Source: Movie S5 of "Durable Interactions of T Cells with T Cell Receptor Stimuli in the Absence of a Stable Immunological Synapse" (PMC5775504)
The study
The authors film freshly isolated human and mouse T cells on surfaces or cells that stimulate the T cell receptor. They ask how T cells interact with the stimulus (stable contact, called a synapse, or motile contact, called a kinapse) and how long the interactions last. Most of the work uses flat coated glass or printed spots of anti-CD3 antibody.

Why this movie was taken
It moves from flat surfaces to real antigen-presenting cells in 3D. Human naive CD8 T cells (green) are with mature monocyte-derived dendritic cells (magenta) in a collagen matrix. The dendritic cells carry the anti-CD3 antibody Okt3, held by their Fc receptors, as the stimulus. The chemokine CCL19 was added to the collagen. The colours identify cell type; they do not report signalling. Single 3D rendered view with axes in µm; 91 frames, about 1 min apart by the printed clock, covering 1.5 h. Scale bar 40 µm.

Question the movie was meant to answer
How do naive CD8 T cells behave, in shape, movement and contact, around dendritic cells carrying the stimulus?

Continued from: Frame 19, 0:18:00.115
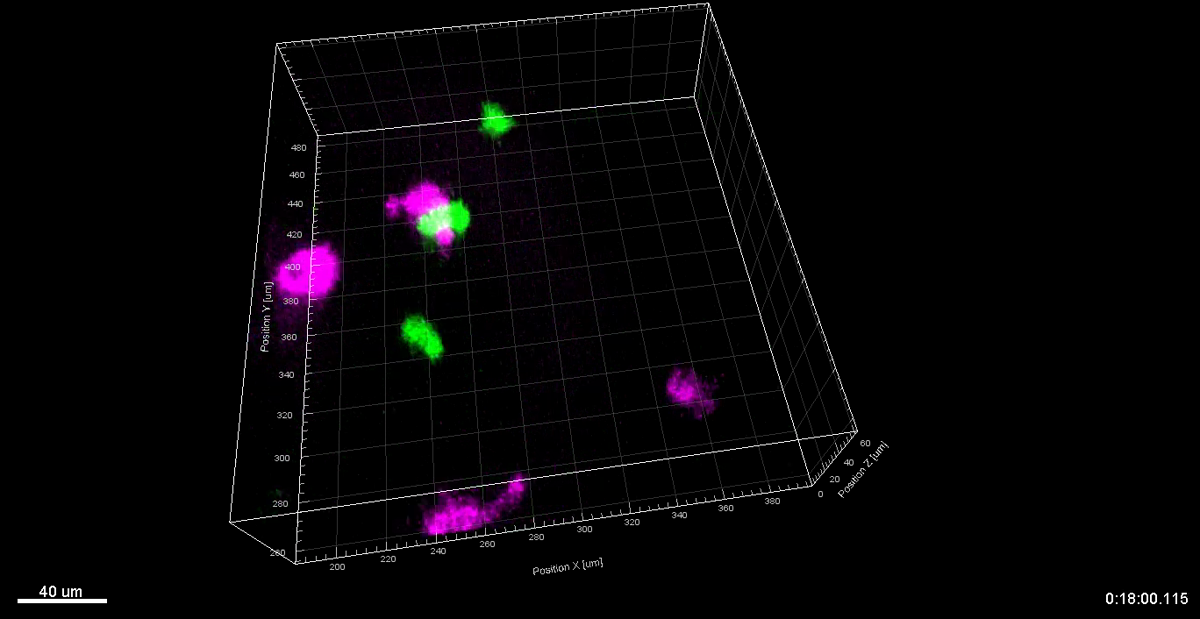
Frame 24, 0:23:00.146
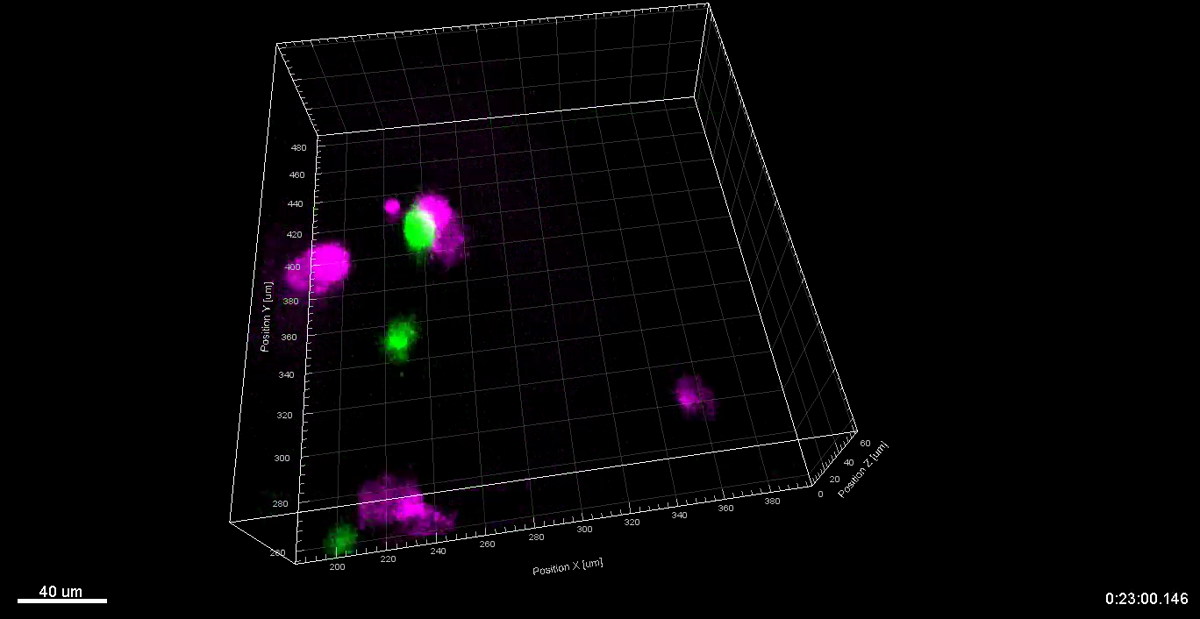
The naive CD8 T cell on the shared dendritic cell stays almost in place while its contact moves around the host. It draws in its outer lobe within a minute, stretches into a band beneath the dendritic cell, points briefly toward the opposite side and ends as a smooth oval against one flank. After that first retraction its body creeps only 1 to 2 µm per minute, roughly a tenth of the free T cells' speed, while the dendritic cell's bulk swings past it. Host movement therefore explains much of the apparent gliding. If it is the resident, contact reaches 23 minutes. It is held without a fixed contact face, either as a durable kinapse confined to the host, a form described for motile T cells (PMC6643047), or as a slow synapse shifted by a moving partner. The small dendritic cell body that had joined the host's side rounds up and parts from it again.

The T cell approaching this pair turns away, slows and disappears at the far edge, which argues against strong attraction. Another enters at 15 to 20 µm per minute and ends beside the crawling dendritic cell without clear contact. That dendritic cell turns along the edge instead of leaving, its trailing process thinning and shortening. The free T cell alternates points and rounding, travelling only about 10 µm.

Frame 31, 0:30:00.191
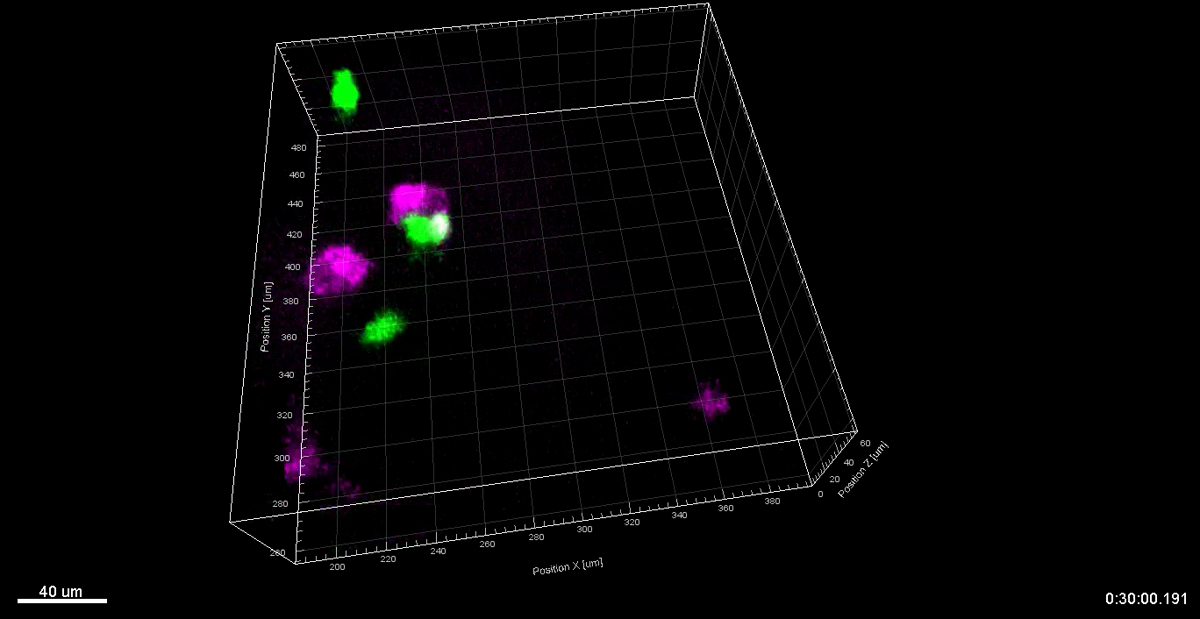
The naive CD8 T cell on the shared dendritic cell now looks more like it is in a synapse: it stays compact and nearly in place for the whole seven minutes, shifting mostly 1 to 3 µm per minute. It flattens briefly against the dendritic cell's side, then sits as a smooth oval below it. This change of position comes mainly from the dendritic cell, whose bulk swings around the T cell while their broad contact persists. If it is the resident, contact reaches 30 minutes. Accumulated receptor triggering by Okt3 may finally be suppressing its crawling, but actin and calcium are not reported here, so this is inferred from shape and position.

The host also sends a thin, faint process toward the neighbouring dendritic cell at about 26 to 28 minutes and then withdraws it. The small dendritic cell body ends up overlapping the host's brightest part, so whether it has rejoined cannot be told.

The free T cell makes one real excursion. It stretches toward the pair at 26 minutes, then shifts roughly 25 µm in a minute to touch, or nearly touch, the side of the neighbouring dendritic cell at 27 minutes. By 28 minutes it has backed away and compacted near its old place, a very brief contact that did not hold it. The crawling dendritic cell advances 40 to 50 µm along the edge and dims as the volume boundary cuts across it; the T cell beside it vanishes early, without a lasting contact. An elongated T cell enters at the far side.

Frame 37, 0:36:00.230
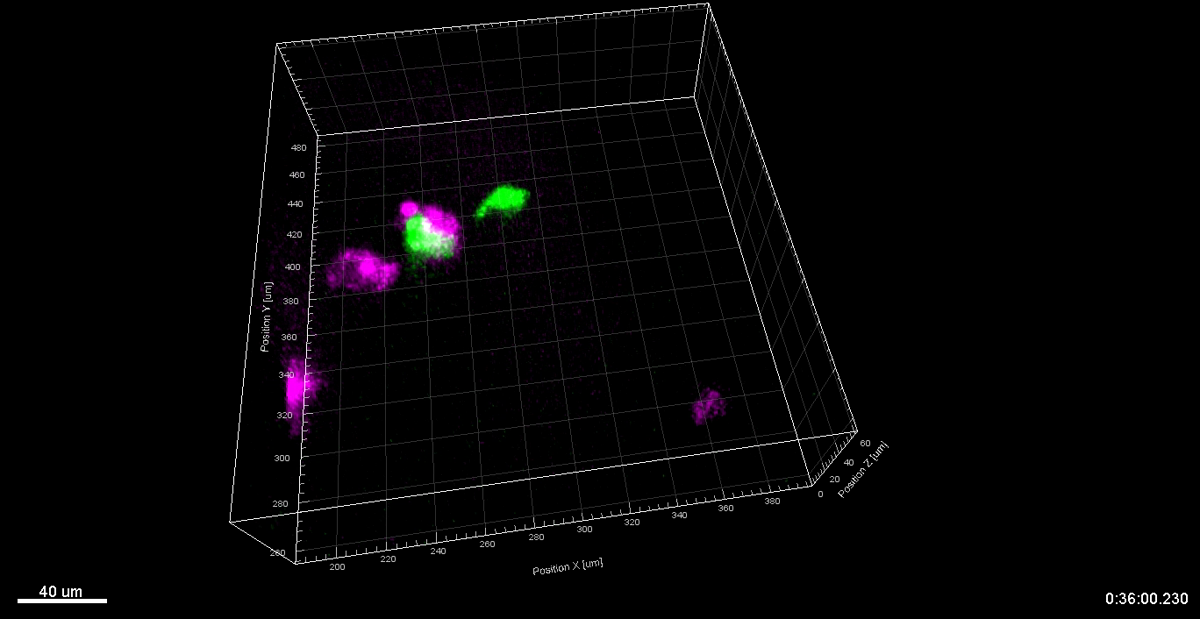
The free naive CD8 T cell, with little net travel for half an hour, switches to fast migration and samples two dendritic cells without stopping. From about 31 minutes it travels roughly 15 to 30 µm per minute, returns to the side of the neighbouring dendritic cell for one to two minutes, then leaves and passes along the shared dendritic cell. A T cell clears that host by 36 minutes, elongated with a thin tail. This fits a polarised cell dragging its uropod, with brief kinapses on both hosts. The emerging cell is markedly brighter than the one that arrived, so it either changed depth or exchanged places in the overlap, although the steady course favours one cell. It was therefore probably capable of migrating throughout, and any Okt3 signal was too short or weak to arrest it; CCL19 may favour that motility.

The resident T cell stays on the shared dendritic cell, which could extend contact to 36 minutes. It shifts from below to the side, lengthens, then broadens again, with single steps of 5 to 8 µm, so my synapse-like reading is weakened, although its host is also reshaping.

The small dendritic cell body is distinct again beside the host, so it had not been absorbed. The dendritic cell crawling along the edge continues by 30 to 35 µm, still partly cut off. The far-side T cell vanishes at the volume edge.

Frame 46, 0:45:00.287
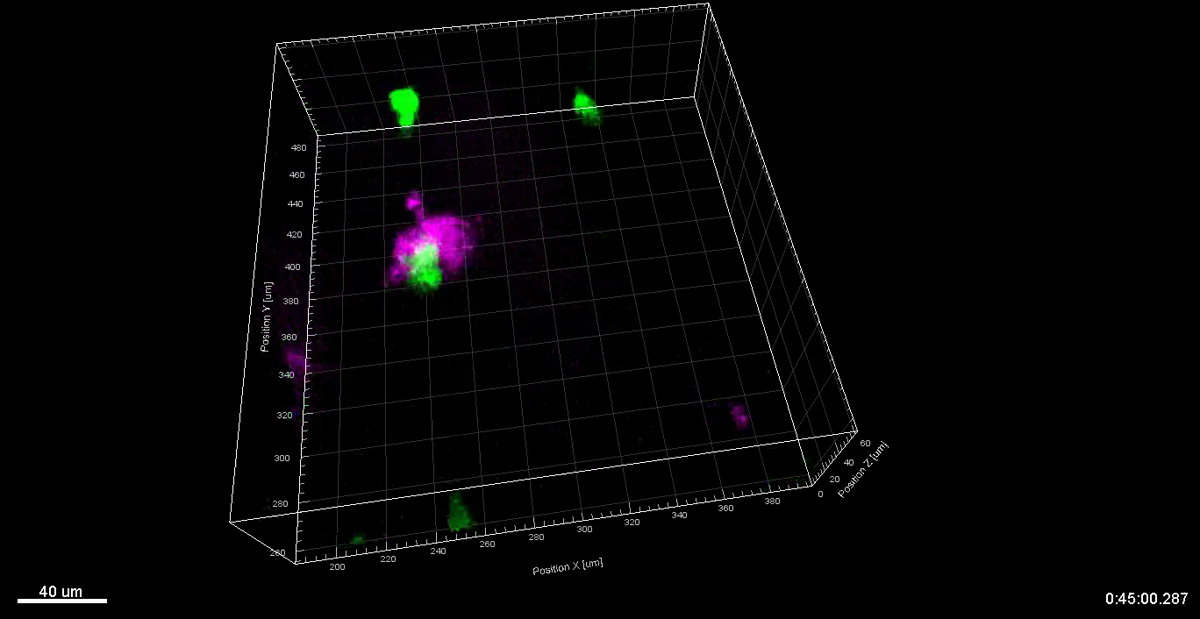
The resident naive CD8 T cell gains a second dendritic cell without leaving the first, because the neighbouring dendritic cell comes to it. That cell elongates, meets the T cell's lower end by about 39 minutes and draws its trailing process in behind it, probably by rear contraction. The T cell forms an oval bridge between the two for several minutes. By 44 to 45 minutes the dendritic cells are closely apposed and the T cell lies over their lower side. If it is the original resident, contact reaches 45 minutes, held but still sliding and reshaping; a second Okt3-bearing surface could add receptor triggering, though none is measured here.

The released T cell shows no lasting arrest. It turns sharply at about 38 minutes and crosses open matrix at roughly 20 to 30 µm per minute, dimming near the volume edge. Two T cells entering on the opposite side have not reached the cluster; the larger slows after about 42 minutes and reshapes. The small dendritic cell body remains attached by a thin stalk.

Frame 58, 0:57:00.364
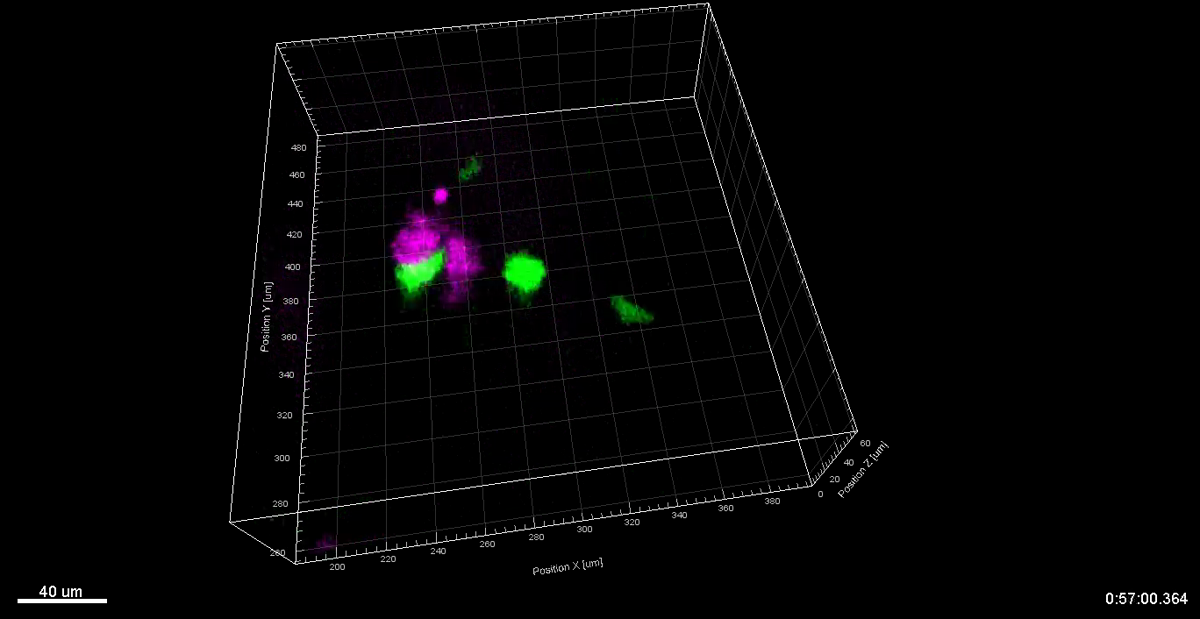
A naive CD8 T cell stays with the dendritic cell cluster while a second one visits and moves on. The larger T cell at the far edge resumes migration and reaches the cluster by about 51 minutes, where its signal merges with the resident's. At 53 minutes one T cell lies just below the other, and by 57 it has rounded up about 10 µm clear of the nearest dendritic cell. If this is the newcomer, it made another brief kinapse, but the merger could have hidden an exchange of places.

The remaining T cell shifts to the junction between the dendritic cells, then spreads broadly under one as a cleft opens between them. If it is the original resident, contact reaches 57 minutes, longer than any other here and still mobile. The same loaded hosts therefore hold one T cell and release another; T cell state, contact geometry, local Okt3 density or receptor engagement may differ, and none is reported here.

The small dendritic cell body loses its visible stalk and rounds up. The smaller of the dendritic cells that began as a pair, dwindling in view for half an hour, is no longer seen after about 47 minutes; it shrank far more than the other dendritic cells, so it probably moved out of the volume rather than only bleached. The earlier released T cell exits. Other dim T cells keep migrating without contact.

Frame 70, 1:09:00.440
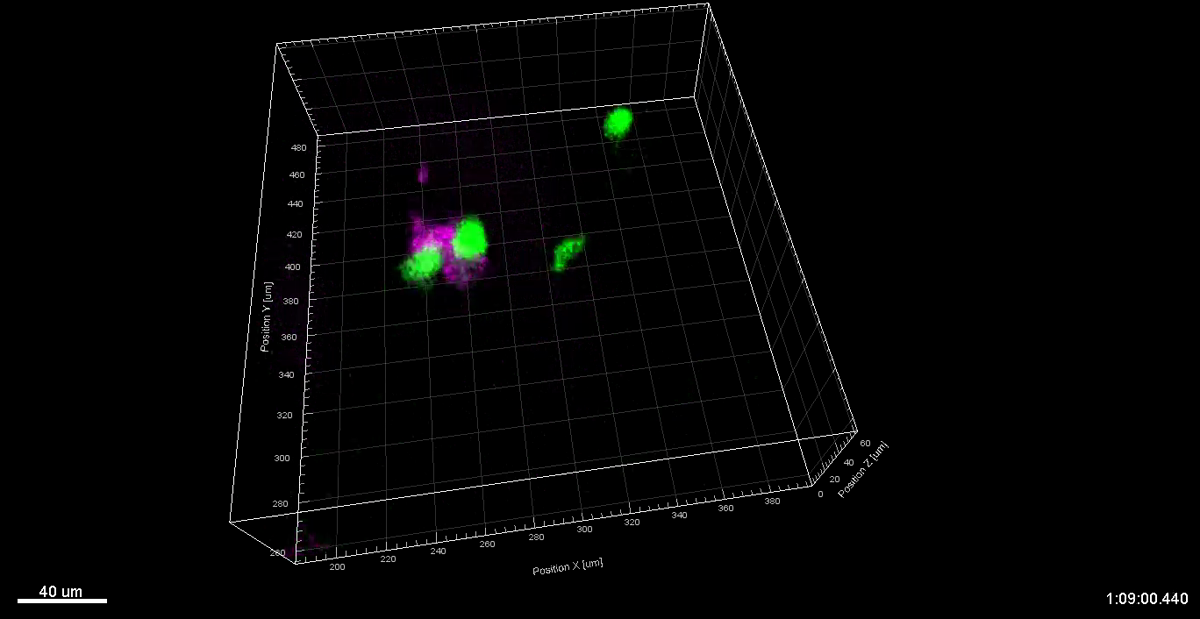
Two naive CD8 T cells now hold onto the dendritic cell cluster together. The T cell that had rounded up in the gap goes back instead of leaving: it stretches into two lobes, reaches the second dendritic cell by about 60 minutes, spreads along it as a crescent by 63, then gathers into a compact oval near the junction by 67 to 69. This attach, spread and compact sequence, with about nine minutes of contact, could be an early synapse. If it is the newcomer, its first visit was followed by a lasting one, and perhaps that visit lowered its threshold for stopping.

The resident keeps its place under the first dendritic cell while reshaping. If it is the original, contact reaches 69 minutes. The cleft between the dendritic cells largely closes.

A third T cell makes a passing contact. It appears dimly at 60 minutes beside the tip of the second dendritic cell's lower process, clear of the resident, and brightens as it comes up against the resident by 61. It then slides past and leaves at 15 to 20 µm per minute from about 63. Its dim, separate arrival suggests that it came from another depth rather than out of the cluster, although an exchange with the resident while they touched is possible. Other T cells migrate past without contact; one slows at the far corner.

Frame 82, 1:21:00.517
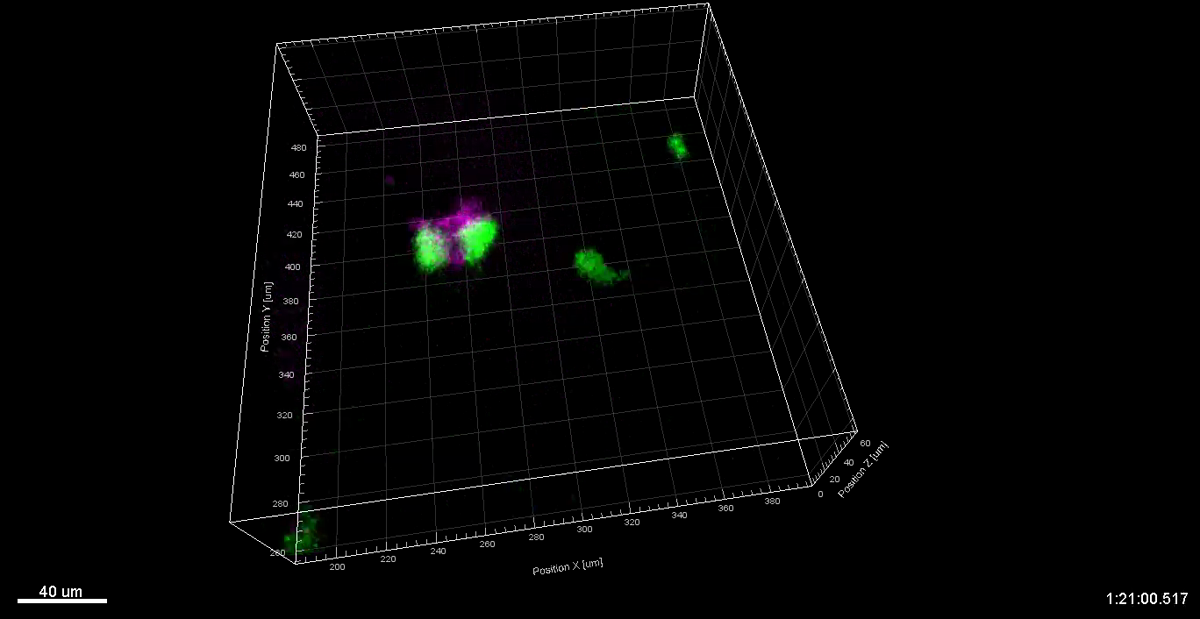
The two naive CD8 T cells on the dendritic cell cluster both stay attached but use their contacts differently. The one near the junction keeps a broad, compact oval form with only small shifts, so if it is the same cell its contact lasts about 20 minutes. That strengthens the early-synapse reading, probably through sustained Okt3 triggering. The resident broadens, and from about 71 to 75 minutes its body meets or overlaps the junction cell's before dendritic cell material shows between them again. It pushes a lobe up its host's outer side at about 77 minutes, swings it down the same side a minute later, then compacts by 81. If it is the original, that is 81 minutes of held but mobile contact. The dendritic cells reshape too, their bulk ending mostly above and between the T cells. The small dendritic cell body ends more than 20 µm clear of them and fades, so its separation looks real.

Free T cells keep migrating at roughly 15 to 25 µm per minute. One pauses near the far side, then seems to turn inward, its tail trailing away from the cluster, still about 35 µm off. Another crosses open matrix and vanishes. A dim T cell lingers about ten minutes beside dendritic cell material at the near corner, perhaps another contact, though the edge cuts it off.

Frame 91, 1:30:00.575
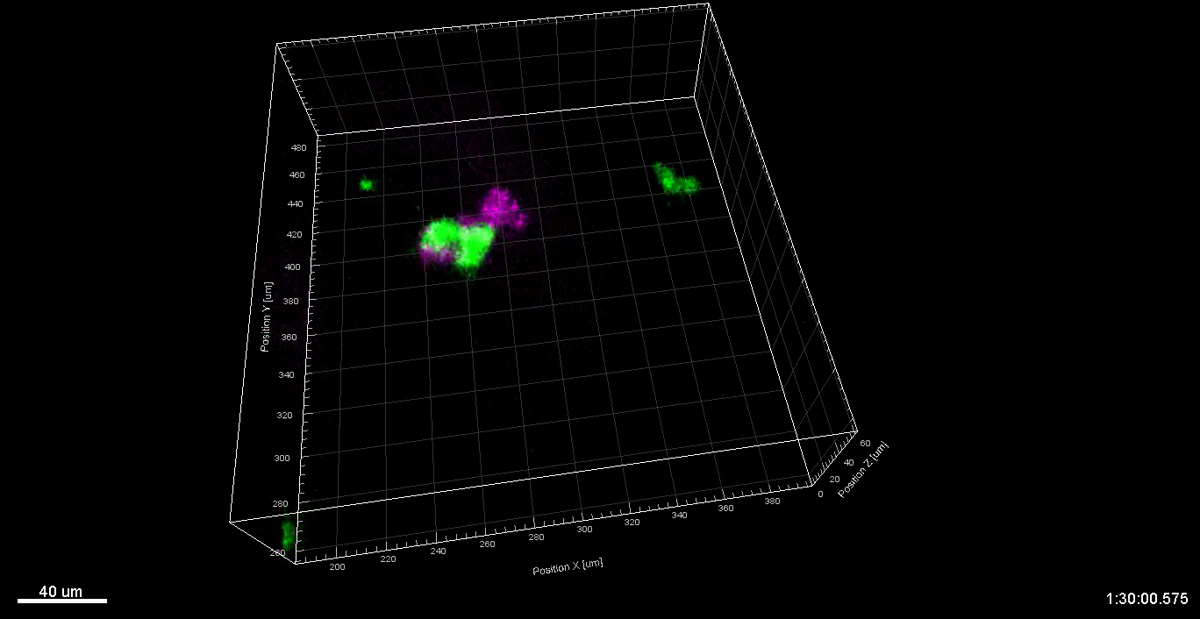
A third naive CD8 T cell visits the dendritic cell cluster and leaves while two stay. The free T cell that was turning inward approaches at roughly 20 µm per minute and comes up against the junction T cell by 83 minutes. By 84 its signal has merged along that side of the cluster. By 85 a T cell emerges beyond the opposite side, and by 86 it is clear, migrating away at 10 to 20 µm per minute. If this is the same cell, it made a kinapse of only two to three minutes, though the overlap could hide an exchange.

The retained T cells slide together again until their bodies touch, while a dendritic cell lobe swings outward beside them. If their identities held, their contacts last 90 and about 30 minutes. This shift weakens the stable-synapse reading for the junction cell and favours retention with continued motility, probably a balance between Okt3-driven adhesion and ongoing actin remodelling. The movie therefore ends with both brief and prolonged contacts on stimulus-bearing cells, but shape alone cannot show which T cells were activated.

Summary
Naive CD8 T cells receive two cues here. CCL19, through CCR7, is known to sustain crawling, though CCR7 can also promote adhesion and T cell receptor signalling (PMC6339918). Okt3 on dendritic cells triggers the receptor and can promote adhesion and arrest. One T cell already overlaps a dendritic cell at 0:00, and a T cell remains there throughout, reshaping and shifting its contact, with its most compact, settled phase at 23–30 min. In that phase it moves mostly 1–3 µm/min while the host swings around it. Other T cells crawl at roughly 15–25 µm/min with changing, often elongated shapes. One probably visits the same host at about 7–10 min and leaves. A T cell with little net travel for 30 min touches the neighbouring dendritic cell briefly at 27 min, then migrates past two dendritic cells by 36 min without stopping. That neighbour joins the occupied dendritic cell at 39–45 min. A second T cell, after rounding up beside this cluster at 57 min, attaches by about 60 min and stays. Two others make passing contacts of a few minutes (60–63 and 83–86 min). At 90 min two T cells remain, touching each other. Overlap makes the long identities provisional.

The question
Partly. Free T cells alternate between rounded and elongated, often tailed shapes while crawling. On dendritic cells, some make kinapses lasting minutes (7–10, 32–36 and 83–86 min), while others are retained: about 30 min for one and up to 90 min for another. Even retained cells reshape and shift position (5, 18, 45 and 90 min), partly because their hosts move, so prolonged contact need not mean a fixed synapse; kinapses confined to one antigen-presenting cell can also be durable (PMC6643047). The most synapse-like intervals are 23–30 min and 67–81 min. The sister recording agrees on retention: T cells surround one dendritic cell throughout and ring it at the end, while others crawl past. Projection hides true contact and cell exchanges, and the sample is small. Without unloaded dendritic cells, conditions lacking CCL19, or a signalling reporter, the movie cannot attribute retention to Okt3 or show activation.

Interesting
1. A T cell rounds up in the gap beside the cluster at 57 min, then reattaches and stays. Its earlier visit may have lowered its threshold for stopping. Confidence is low, because identities could have swapped, and another T cell touched the neighbouring dendritic cell at 27 and 32 min and still left. Sparse multicolour labelling with a calcium reporter would test whether prior contact predicts longer later contact.

2. A dendritic cell crawls to the T cell-bearing dendritic cell and stays closely apposed (39–45 min), after the occupied cell had sent a thin process toward it at 26–28 min, so dendritic cells help build these contacts. The approach is clear; attraction is speculative, and CCL19-driven wandering could explain it. Tracking many dendritic cells with and without T cells, and with CCR7 blocked, would distinguish these.

3. The two retained T cells meet at about 71–75 min and end body to body. They may be exchanging adhesion or cytokine signals, or simply sharing limited dendritic cell surface. Apposition is likely, but its function is unknown. High-resolution imaging of membranes and LFA-1, followed by LFA-1 blockade with controls for its effect on dendritic cell contact, would test this.

